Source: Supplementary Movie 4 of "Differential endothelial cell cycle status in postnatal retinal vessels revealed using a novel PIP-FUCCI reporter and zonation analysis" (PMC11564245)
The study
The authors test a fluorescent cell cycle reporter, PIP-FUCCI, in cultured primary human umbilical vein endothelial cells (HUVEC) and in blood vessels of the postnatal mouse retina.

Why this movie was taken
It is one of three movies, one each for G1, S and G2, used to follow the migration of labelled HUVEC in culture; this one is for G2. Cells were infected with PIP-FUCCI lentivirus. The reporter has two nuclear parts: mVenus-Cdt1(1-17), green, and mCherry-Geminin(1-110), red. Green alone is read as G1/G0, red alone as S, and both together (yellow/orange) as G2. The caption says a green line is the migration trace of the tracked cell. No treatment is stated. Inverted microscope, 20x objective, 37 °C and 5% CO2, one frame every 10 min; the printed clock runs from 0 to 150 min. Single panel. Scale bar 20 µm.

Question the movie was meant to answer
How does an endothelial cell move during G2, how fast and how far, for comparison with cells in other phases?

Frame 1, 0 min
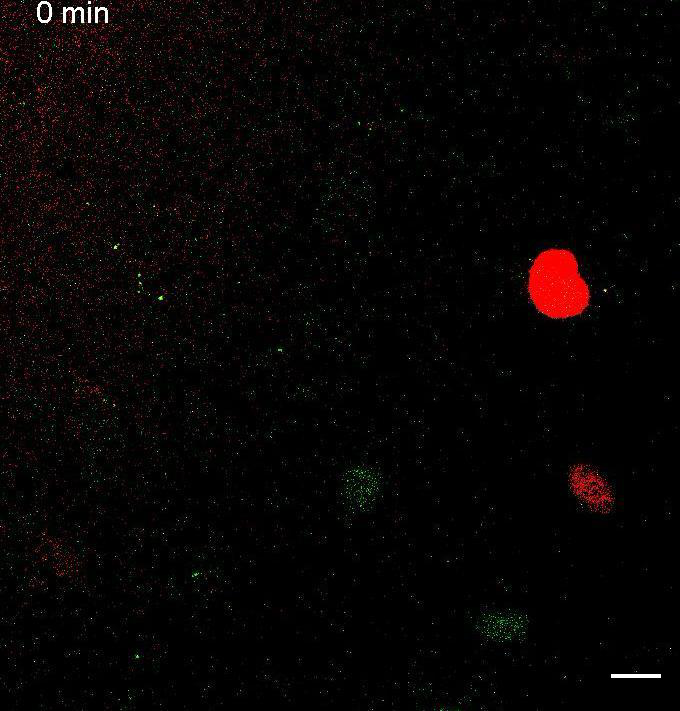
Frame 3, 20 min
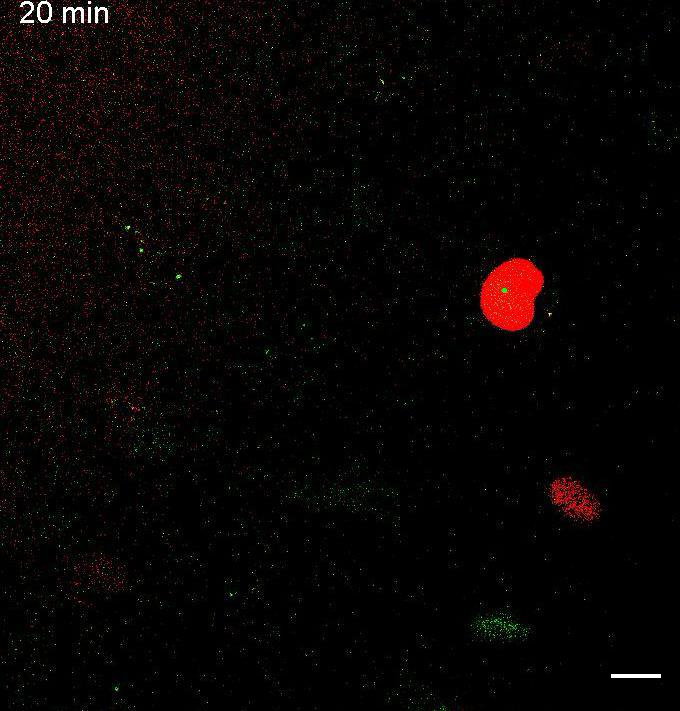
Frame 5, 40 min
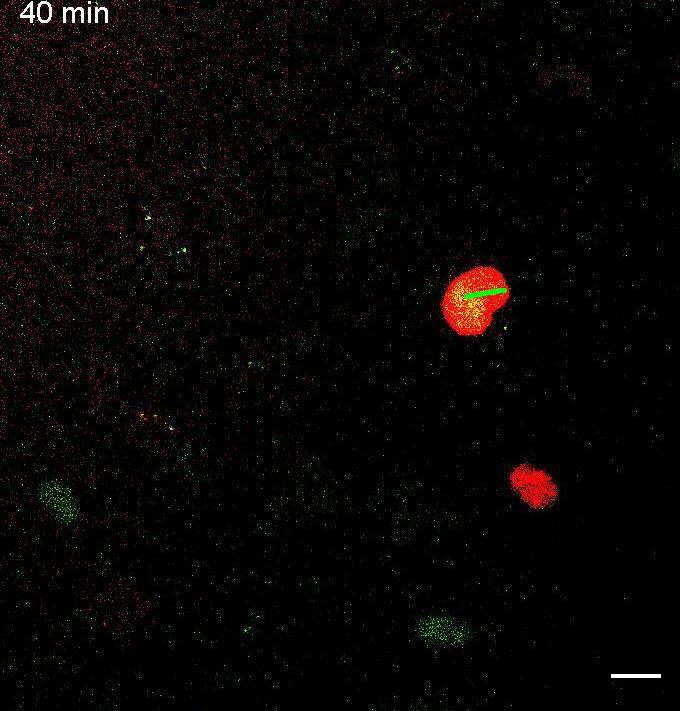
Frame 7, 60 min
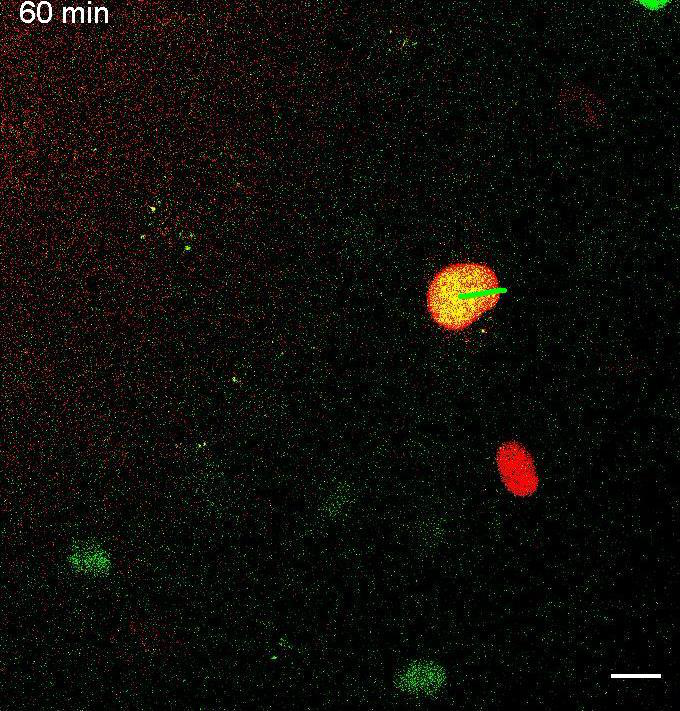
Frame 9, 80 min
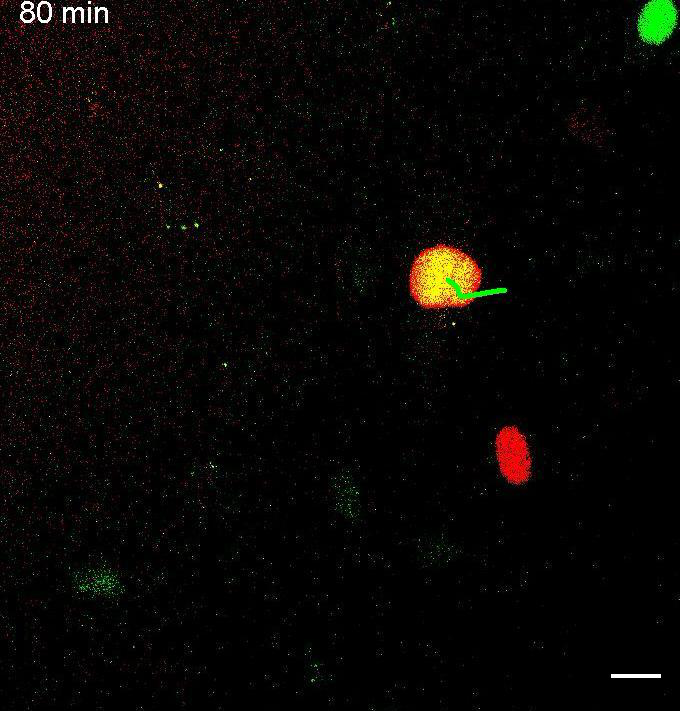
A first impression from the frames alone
A juxtanuclear punctum stays with the nuclear notch and orbits with it by about 70° before mitosis. Seen: a small spot positive in both channels sits about 4-8 µm outside the nucleus and keeps pace with the moving cell, so it is not debris on the dish. By eye its bearing from the nuclear centre moves steadily in one sense: directly behind the first heading at 0 min, about 30° round by 20-30 min, about 60° by 50-60 min and about 75-80° by 80 min, then nearly constant to 100 min. The notch turns the same way and flattens. No earlier note mentions the spot. Known: autofluorescent lysosome or lipofuscin granules often cluster near the centrosome and Golgi. Inference: the notch may house that organelle cluster, and nucleus and organelles may rotate together during late S and G2. The spot would then be an unplanned fiducial for nuclear orientation. Much of the rotation precedes the 60-80 min turn, so internal polarity could lead the course change, and the 'rear' notch had already left the rear before the turn.

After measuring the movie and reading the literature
A perinuclear speck and nuclear dent turn together
In one blood-vessel lining cell about to divide, a bright speck beside the nucleus and a dent in the nucleus swing the same way, by about 70 and 115 degrees, but nuclei in the same cultures often rotate and nothing shows that this steers the cell.

What cannot be tested comes first: there is no centrosome, Golgi or lysosome marker, so the idea that the dent houses an organelle cluster is open. The test that could be run on the wider claim, whether nuclear rotation goes with course change, came out at chance: same sense in 9 of 17 windows across the movies.

What is seen, in one cell, is solid. A HUVEC followed from late S phase towards mitosis carries a speck, bright in both channels, outside its nucleus. It is the strongest such peak around the nucleus in 11 of 11 frames; the same detector passes only scattered or brief peaks at other nuclei. It travels about 63 um with the cell, so it is not debris on the dish. Seen from the nuclear centre it swings 69 degrees in one sense and then holds still. The dent and the registered nuclear outline each turn 116 degrees the same way.

They are not locked. The correlation of 0.97 is mostly shared trend: with the trend removed it is 0.49, and step by step 0.48. In the first ten minutes the dent turns 34 degrees and the speck 8, and the dent is nearly flat after about 60 min.

The rotation is not rare. Elongated nuclei turned 45 degrees or more in 10 of 36 windows of 100 min, and 69 or more in 3 of 36.

A lead of rotation over the course change is present but tiny: 40 min for the speck, 46 for the dent, 47-54 for the heading depending on the averaging. That is about one frame in one cell. The speck also keeps 21-53 degrees to one side of the local rear before and after the turn. One neighbour turns its course and axis at a similar time, while other nuclei move elsewhere, so sheet movement is possible but unproven.

In Movie 1, one dented nucleus turns about 70 degrees with a faint haze, but the haze lies about 90 degrees from the dent and later parts from it. In Movie 3, a large S/G2 nucleus has no such speck.

The source paper plots speed and distance only; Fig 1 and Supp Fig 1 show nothing on dent, speck or rotation. The nearest paper I opened, PMC10791920, notes prophase nuclear rotation and G2-M envelope invaginations in other human cells. My reading is ordinary nuclear rotation, with a loosely coupled speck as an accidental marker; its cause is untested.

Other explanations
(a) Centrosome/Golgi/lysosome cluster housed in the notch: 15%. The needed test, a centrosome, Golgi or lysosome marker, cannot be run here. For: notched side, follows for 100 min. Against: 5-9 um outside the edge; detrended coupling only 0.49; Movie 1 haze about 90 deg from the notch (0 of 1 further notched cells agree).
(b) Internal rotation leads the turn: 5%. Midpoints: spot 40 min, notch 46 min, heading 47, 49, 51 or 54 min for heading windows of 10-40 min. Monte Carlo with assumed errors gives a 10 min lead (95% 4-19). The lead holds its sign but is about one frame, in 1 cell; 9 of 17 sign agreement elsewhere and the offset from the rear staying -21 to -53 deg speak against it.
(c) Passive trailing, the granule lagging behind a turning nucleus: 15% for the spot's bearing alone. For: constant offset from the rear. Against: the outline itself rotates.
(d) Debris, noise, different spots: under 2%.

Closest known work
Nearest opened: PMC10791920. Same: human cells near mitosis, states that rounding allows nuclear rotation in prophase and cites centrosome-mediated envelope invaginations at G2-M. Differs: RPE-1 and cancer cells, centrosomes labelled, later stage.
PMC9179490 (opened): centrosome behind the nucleus, reorienting in turns, Dictyostelium.
PMC2850381 (opened): dynein/BICD2 tethers centrosomes to the nucleus in G2; the rotation hits were about image analysis.
PMC5898915 (opened): HUVEC polarity; Golgi often in front of the nucleus, opposite to this spot.
PMC7290758 (opened, no keyword match; abstract): Golgi encircles the nucleus in G2, against a single spot being Golgi.
Lead only: Levy & Holzbaur 2008, 'Dynein drives nuclear rotation during forward progression of motile fibroblasts', seen as a reference, not found by search, not read.
Left as new: only that a speck and a dent were seen turning in one sense in one late-S/G2 HUVEC.

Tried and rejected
Notch fit corrupted by the drawn trace from frame 5 on, redone with the trace masked. Common stage drift rejected: nuclei and puncta move in different directions. Spot detector elsewhere: tracked cell 11/11, neighbour 1/12, Movie 3 S/G2 nucleus 0/5, Movie 3 tracked S nucleus 7/33 with a brief consistent run at frames 42-45, Movie 3 green nucleus 1/10, Movie 2 nucleus 0/3. Rotation driven by turning: not supported across movies (9 of 17). Frame 12 onward not used: the reporter fills the cell.

